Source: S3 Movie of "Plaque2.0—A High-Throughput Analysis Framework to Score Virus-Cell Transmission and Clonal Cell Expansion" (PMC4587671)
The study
The authors present software that detects and measures virus plaques and cell colonies in low-magnification fluorescence images, and test it on several viruses, including two strains of vaccinia virus, WR and IHD-J.

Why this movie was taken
To follow infection by the two strains over time across a range of virus doses. Monolayers of monkey kidney BSC40 cells in a 96-well plate were infected with serial dilutions of VACV-WR-E/L-GFP or VACV-IHD-J-E/L-GFP, which make GFP from a viral early/late promoter, so GFP marks infected cells. Each square is one well. Labels: top and bottom rows and the leftmost column, no infection; upper block WR, lower block IHD-J (several rows each, probably replicates); virus amount decreases from left to right. Colour is GFP intensity, from violet (min) to red (max), not separate markers. Printed clock: 0.3 to 21.8 hours post infection, 37 frames, about 0.6 h apart if evenly spaced. Scale bar 1000 µm. S2 Movie has the same caption; the medium (liquid or gelled) is not stated.

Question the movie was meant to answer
How does the GFP signal change over time in each strain and at each virus dose, and do the strains differ?

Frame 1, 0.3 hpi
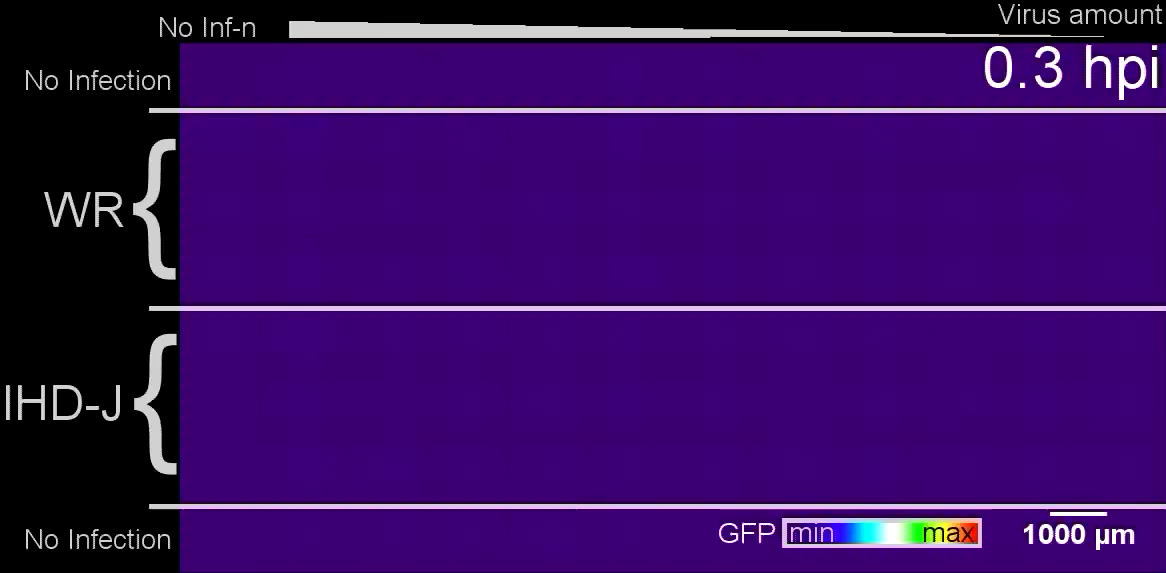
Each well holds a monolayer of BSC40 cells, and across the plate they face falling doses of two vaccinia strains. From other work, vaccinia replicates entirely in the cytoplasm. An entering core carries its own RNA polymerase and starts early transcription within minutes; uncoating, DNA replication in cytoplasmic factories and late transcription follow over hours. The early/late promoter is active in both phases, so GFP reports viral gene expression, not particle binding or release of progeny.

Some progeny gain extra membranes and reach the cell surface, where they either stay attached and are pushed into neighbours by actin tails or detach and seed distant cells. IHD-J is known to release far more virus than WR, largely through a change in the envelope protein A34. The experiment can therefore separate dose, which sets how many cells are infected at first, from strain, which may set how infection spreads afterward.

At 0.3 hpi, GFP sits at the minimum in every well, and the highest-dose WR and IHD-J wells match the uninfected controls. Virions are probably binding and entering, with some cores perhaps already transcribing, but too little GFP has been translated and matured to detect. This is the baseline; it does not yet show which cells are infected or any strain difference.

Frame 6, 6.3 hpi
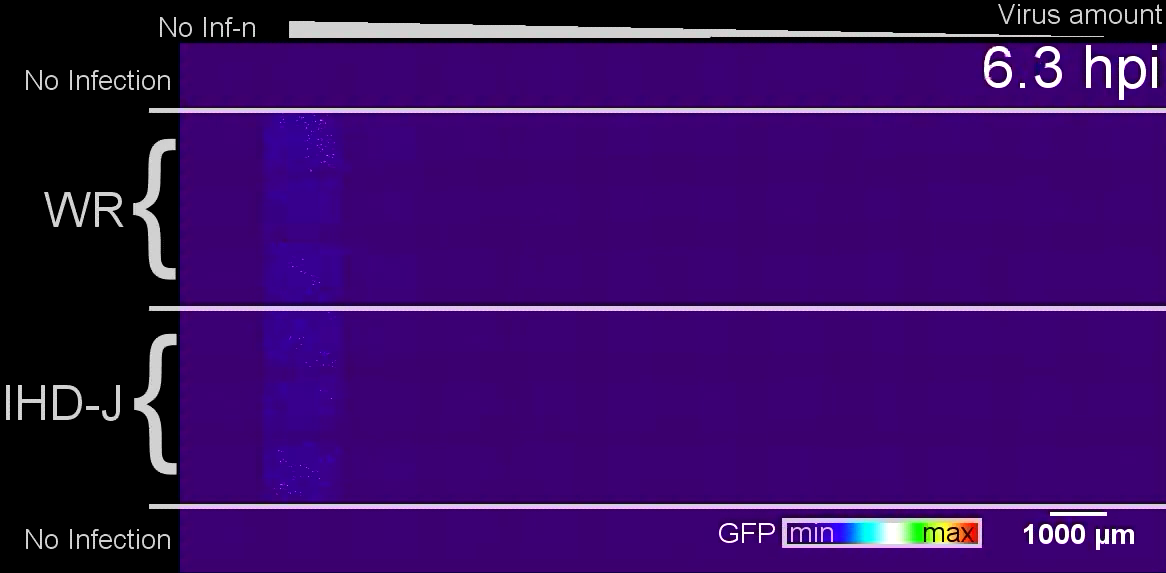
In the highest-dose wells, infected BSC40 cells have now made enough GFP to detect, and WR and IHD-J begin at about the same time. A very faint GFP rise is already present across these wells at 4.3 hpi, the first image after 0.3 hpi, and strengthens until scattered cells stand out by 6.3 hpi. The diffuse rise suggests that many cells express weakly. The brighter cells probably received more genomes or began replicating earlier, since newly copied DNA provides extra templates for the early/late promoter, though their sudden appearance may be exaggerated by video compression.

This is most likely the first round of infection: from other work, vaccinia progeny are only beginning to form around now, and no clusters surround the bright cells. Bright-cell numbers vary between replicates, so they show no strain difference. Lower-dose wells remain at or near control level, as expected if fewer infected cells contribute too little GFP to see. Dose, rather than strain, governs detection so far.

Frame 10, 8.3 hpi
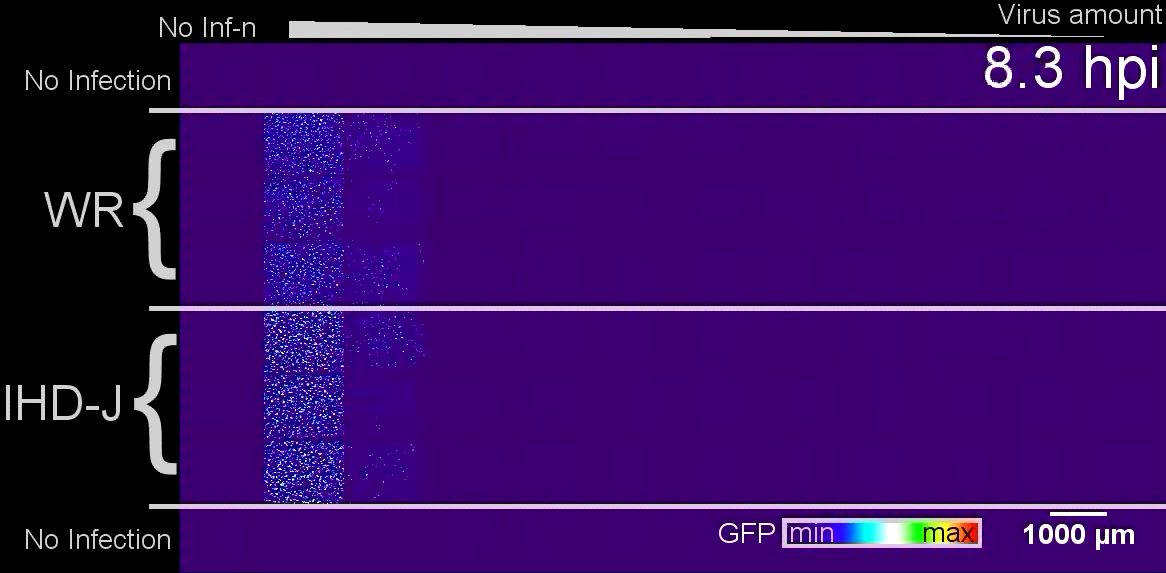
Infected BSC40 cells in the highest-dose wells are accumulating GFP rapidly, and most of this still looks like first-round infection. Positive cells fill in across whole wells at once, with no front advancing from the earlier ones. Continued translation, GFP maturation and transcription from newly replicated genomes probably drive the rise together.

At the next dose, scattered cells become visible around 7.8 hpi and more by 8.3 hpi, roughly 1.5 to 2 h behind the top dose. Because single cells are now resolved, fewer infected cells alone, as I suggested earlier, does not easily explain that delay. Cells receiving fewer genomes probably take longer to reach detectable GFP, though compression could hide faint, isolated cells.

IHD-J wells are now somewhat brighter than WR at the top dose, but replicates vary at the second. A higher effective input or stronger expression could explain this; without clusters or satellite foci, it is not evidence of better spread.

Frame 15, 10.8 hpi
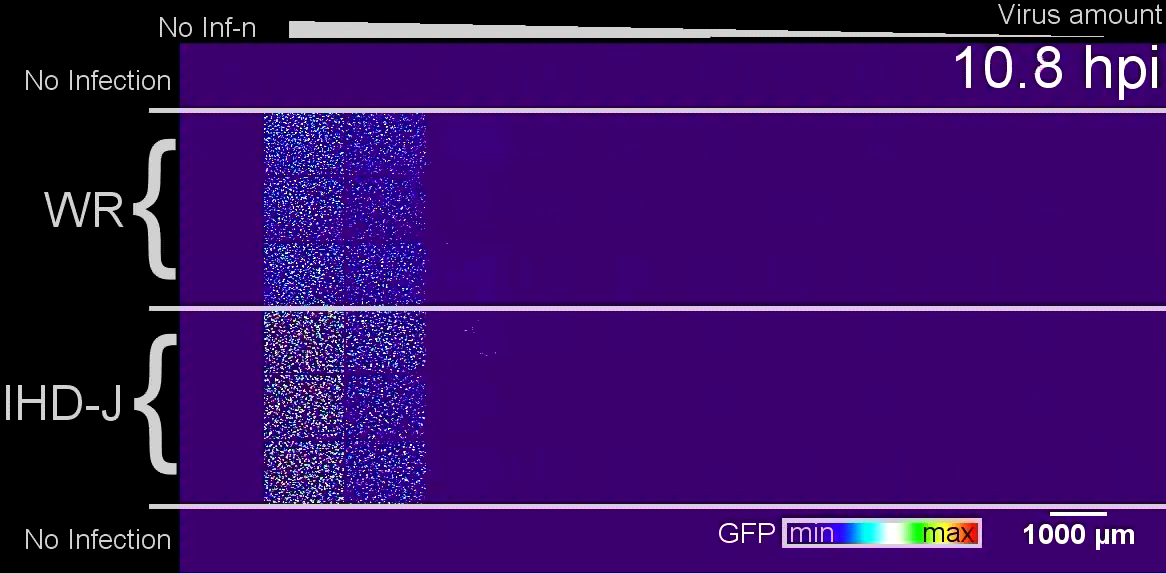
Infected BSC40 cells at the top dose are now mostly raising GFP per cell rather than adding many new positives, although the slowest WR well is still filling. This is expected if late transcription from replicated genomes now dominates. IHD-J cells rise faster: in all three replicates they move past the middle of the scale, and by 10.8 hpi the first few enter its upper part, while WR cells stay in the low-to-middle range. This strengthens the strain difference in GFP output, but input dose and expression strength remain as likely as spread.

At the second dose, positive cells fill whole wells within about 2 h, and lagging replicates largely catch up. Many cells were therefore probably infected already but below detection. The scattered filling, without growing clusters, fits a delayed first round. Second-round cells would probably need several more hours to show, given the initial lag of 4 to 6 h.

At the third dose, a few cells appear in one IHD-J replicate at 10.8 hpi, with a single cell in another IHD-J well and in one WR well, extending the dose-dependent delay in both strains.

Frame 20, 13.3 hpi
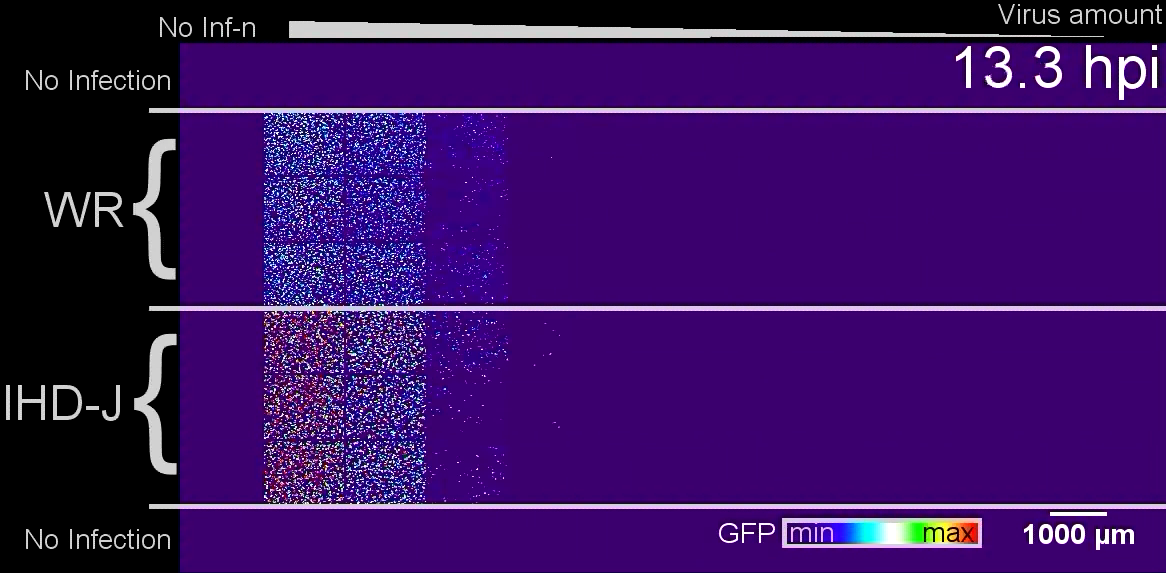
At the third dose, isolated BSC40 cells in both strains now cross the GFP threshold, appearing sparsely at about 11.3 hpi and numbering roughly 40 to 135 per imaged square by 13.3 hpi. The first fourth-dose cells, one in each strain, also show at about 11.3 hpi, so the fastest infections wait little longer at the lower dose. Single-genome infections, whose timing should no longer depend on dose, could explain this. However, fourth-dose wells are still nearly empty, so their usual lag is not yet known, and a video refresh at 11.3 hpi may have revealed cells that began earlier. In other work with an early/late reporter in HeLa cells, infections also started later and less synchronously at low multiplicity (PMC11347022).

IHD-J still produces more GFP: many top-dose cells are in the upper part of the scale, while WR's top two doses converge at a lower level. Second-dose IHD-J wells now look at least as bright as top-dose WR, yet third-dose IHD-J wells do not consistently contain more positive cells. I would therefore now favour stronger expression or replication per cell over higher input.

Faint cells near some bright third-dose cells could be early second-round infections, but slower first-round cells remain possible; no clear plaque or comet has formed.

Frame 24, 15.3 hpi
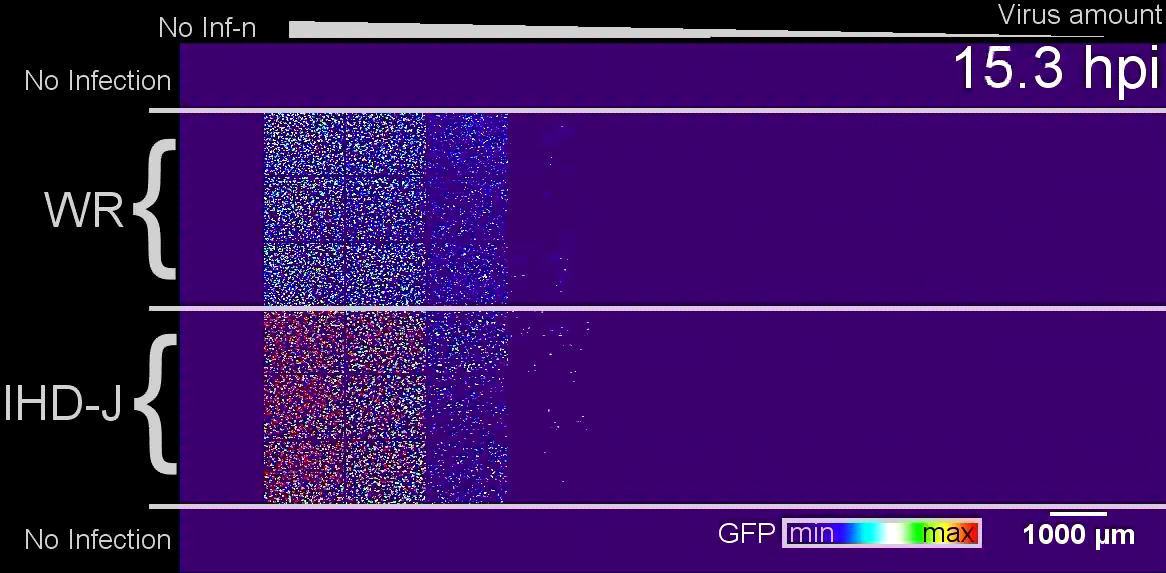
At the third dose, many more BSC40 cells reach detectable GFP in both strains, turning sparse wells into densely speckled ones between about 13.8 and 15.3 hpi. The filling is steady, and two IHD-J replicates still trail the third. New positives arise no more often beside earlier positive cells than elsewhere, rather than around expanding foci. This favours a slow first round spread over at least 4 h, which fits the variable infection starts reported at low multiplicity (PMC11347022), although early second-round infection by dispersed virus could contribute.

The fourth dose mainly gains isolated cells, more of them in IHD-J, but faint GFP patches now appear in WR wells, some beside bright cells and one with no bright cell at its centre. They may be the first groups of weakly infected neighbours, or slow first-round cells too dim to resolve.

IHD-J cells at the second dose now begin to reach the upper part of the scale, still well behind their top-dose neighbours, whereas WR cells at the top two doses rise slowly and stay mostly mid-range. A lower dose therefore mainly delays IHD-J, while WR accumulates less GFP even at high dose, further supporting stronger IHD-J expression or replication per cell. Its efficient release remains untested.

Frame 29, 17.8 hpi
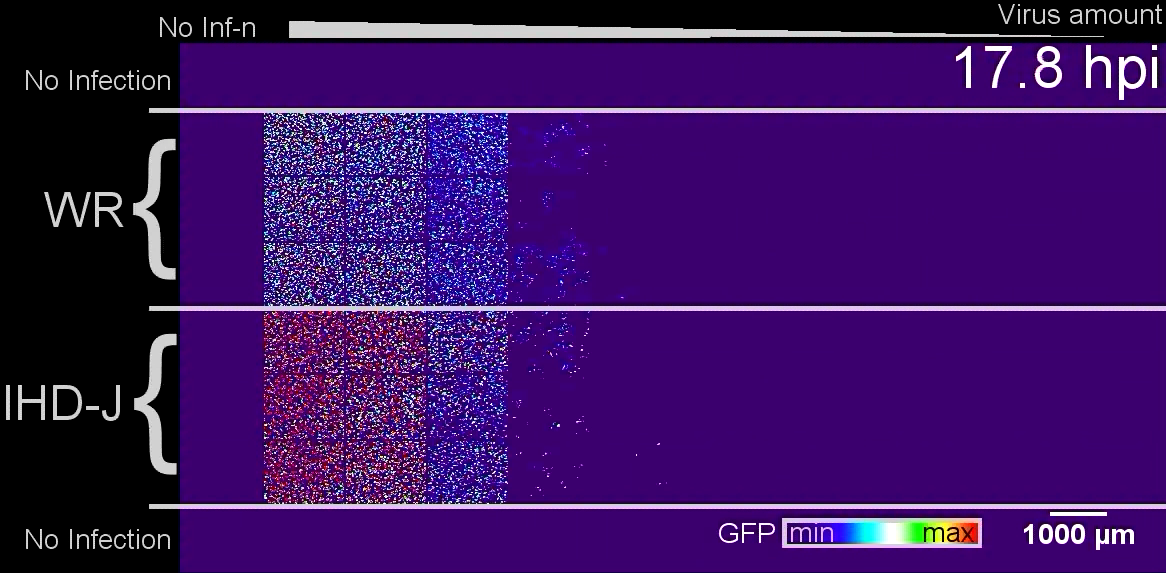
Infection now appears to be spreading locally from single infected BSC40 cells. In fourth-dose WR wells, faint GFP patches around or near brighter cells strengthen and resolve into clusters of weak positives between about 16.3 and 17.8 hpi. Such clustering suggests that progeny have reached neighbours, which are in an earlier phase of expression. The lag also fits: from other work, progeny form from about 6 h, and a second-round cell then needs several hours to make detectable GFP. Compression may blur the patch edges.

Fourth-dose IHD-J wells still hold many separate bright cells, but the same process is starting there: faint companions gather in several groups in the densest replicate and around one founder in another from about 17 hpi. WR patches are broader and began about 1 to 2 h earlier, yet the strains overlap, so this is weak evidence for a difference in spread.

The third dose now approaches whole-well coverage; its positives are too dense to separate slow first-round cells from second-round ones. Many second-dose IHD-J cells move toward the levels of the top dose, while WR rises more modestly. Rare fifth-dose cells appear, first in IHD-J at about 15.8 hpi and in WR by 16.8 hpi.

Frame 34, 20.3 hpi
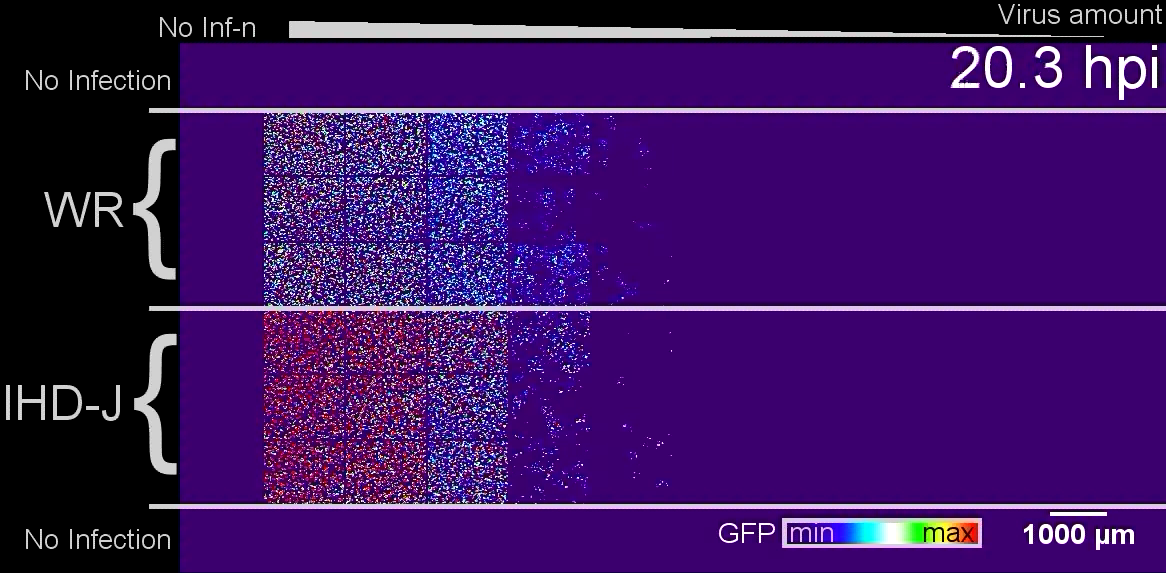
Local spread is now visible in both strains. At the fourth dose, WR clusters brighten and gain weak positives, while IHD-J founders acquire faint companions in all three replicates. These companions probably carry second-round infections, though late first-round cells could contribute. Small groups also form at the fifth dose, where founders are very few: several in WR, and in one IHD-J replicate new positives gather mostly around the three founders already visible at 17.8 hpi. Their closeness is the clearest sign of short-range transfer so far, because so few founders would rarely produce it by chance.

Infected cells are also still accumulating GFP. A few WR cells at the top two doses now enter the upper part of the scale, as do some third-dose IHD-J cells. WR therefore lags rather than having plateaued, although IHD-J's higher output persists. The abrupt brightening at 18.8 hpi affects every dose together and is a video refresh, so cells first seen then may be somewhat older.

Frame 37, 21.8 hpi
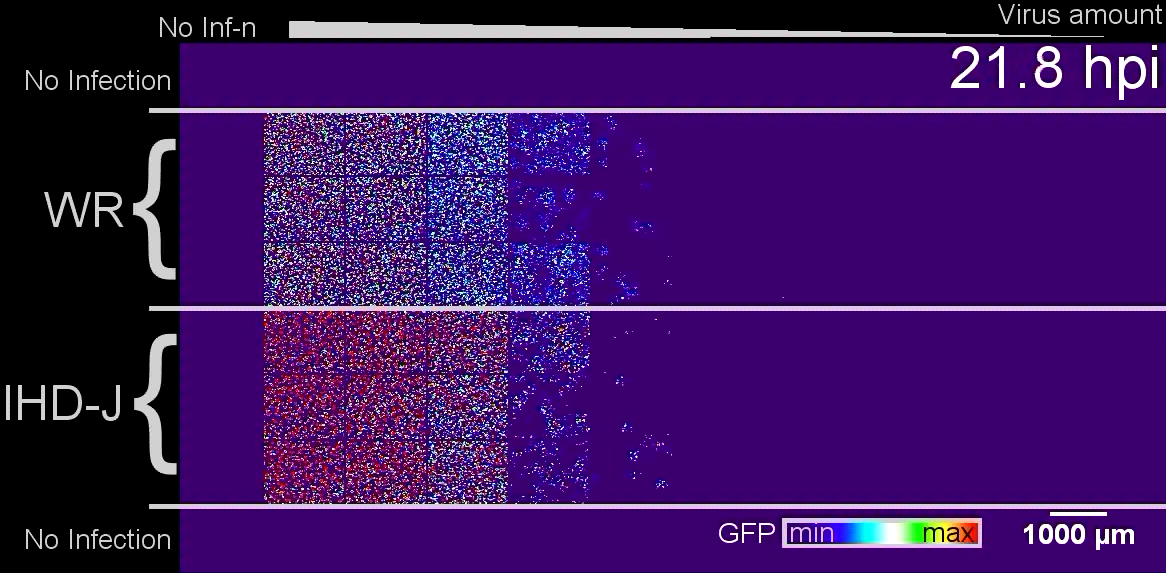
Small foci of infection, probably early plaques, are now consolidating around founder cells in both strains. In fourth-dose WR wells, particularly the sparsest replicate, clusters resolve into compact, roughly round groups of weakly GFP-positive BSC40 cells. The two sparser IHD-J wells hold similar groups with some brighter cells inside. At the fifth dose, well-separated foci are roughly 0.15 to 0.3 mm across in either strain, though WR has more of them and more weakly positive area. The growth is steady between 20.3 and 21.8 hpi.

IHD-J stays brighter: some third-dose cells in all three replicates now reach the upper part of the scale, most in one, while WR's top doses gain only a few such cells. By the end, dose has mainly set the number and delay of infections, and strain the GFP output.

The rounded foci fit transfer to neighbours, but released virus held nearby could contribute. The lack of comets says little, because they depend on fluid flow and time: in the same study's plaque movie, IHD-J streaks become clear in liquid medium only after about 36 h. IHD-J's efficient release is therefore neither shown nor excluded.

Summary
Vaccinia uses infected BSC40 cells to express its genes and make progeny that infect neighbours. GFP from the early/late promoter reports expression, so it lags entry and does not measure release. All wells start at baseline at 0.3 hpi. Top-dose wells are faintly positive by 4.3 hpi, show single cells at 6.3 hpi and are well filled by 8.3 hpi, when second-dose cells are just appearing. Sparse third-dose cells and rare fourth-dose cells of both strains follow at about 11 hpi. GFP per cell keeps rising, probably as replicated genomes support late transcription, and IHD-J wells become brighter than WR wells.

Local spread becomes recognisable at lower doses: weakly positive cells gather around or near WR founders by 15.3 to 17.8 hpi, and around IHD-J founders from about 17 hpi, in all replicates by 20.3 hpi. Rounded foci, probably early plaques, are present in both strains by 21.8 hpi. Third-dose filling up to 15.3 hpi shows no preference for the neighbourhood of earlier positives, so it is probably mainly a slow first round; later filling may mix both rounds. Uninfected controls stay at baseline.

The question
The movie answers the dose and GFP questions clearly in qualitative terms. Lower doses delay detectable GFP and reduce positive cells in both strains (8.3, 13.3 and 17.8 hpi); the lowest doses remain almost entirely negative. The strains differ in brightness: top-dose IHD-J already exceeds WR by 8.3 hpi, many of its cells are in the upper part of the scale by 13.3 hpi, second-dose IHD-J follows by 17.8 hpi, and the gap persists at 21.8 hpi.

The movie only partly answers whether spread differs. Both strains form local foci, but neither shows clear comets within 21.8 h, which is too early to judge: in the same study's plaque movie, IHD-J streaks become clear in liquid only after about 36 h. Effective input was not measured, WR could still be catching up, and video refreshes at 11.3 and 18.8 hpi make onset times near those points upper limits.

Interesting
1. IHD-J wells reach much higher GFP than WR at equal coverage, which suggests greater expression or replication per infected cell. I am confident of the difference at the top three doses, but isolated fourth-dose founders look similar in the two strains when they first appear, so it may develop later in infection. Reporter differences or input could contribute. Match genome input, then measure GFP and viral DNA per cell, with and without AraC, which blocks replication and late expression.

2. Weak positives become recognisable around WR founders about 1 to 2 h before IHD-J founders and end up covering more area, although IHD-J is known to release more enveloped virus (PMC10269806, PMC4863613). WR may transfer to neighbours sooner, or its wells may simply hold more dim founders. My confidence is low. Track matched founders at higher magnification, with neutralising antibody to block released virus, actin-tail mutants and A34 exchange.

3. Third-dose cells reach threshold over at least 4 h, without clustering, possibly reflecting variable entry, uncoating or replication onset. In other work with HeLa cells, infections also began later and less consistently at low multiplicity (PMC11347022). My confidence is good for the spread in timing, moderate for a first-round origin. Synchronise entry, block later entry with neutralising antibody, and image single cells with a marker for viral DNA factories.

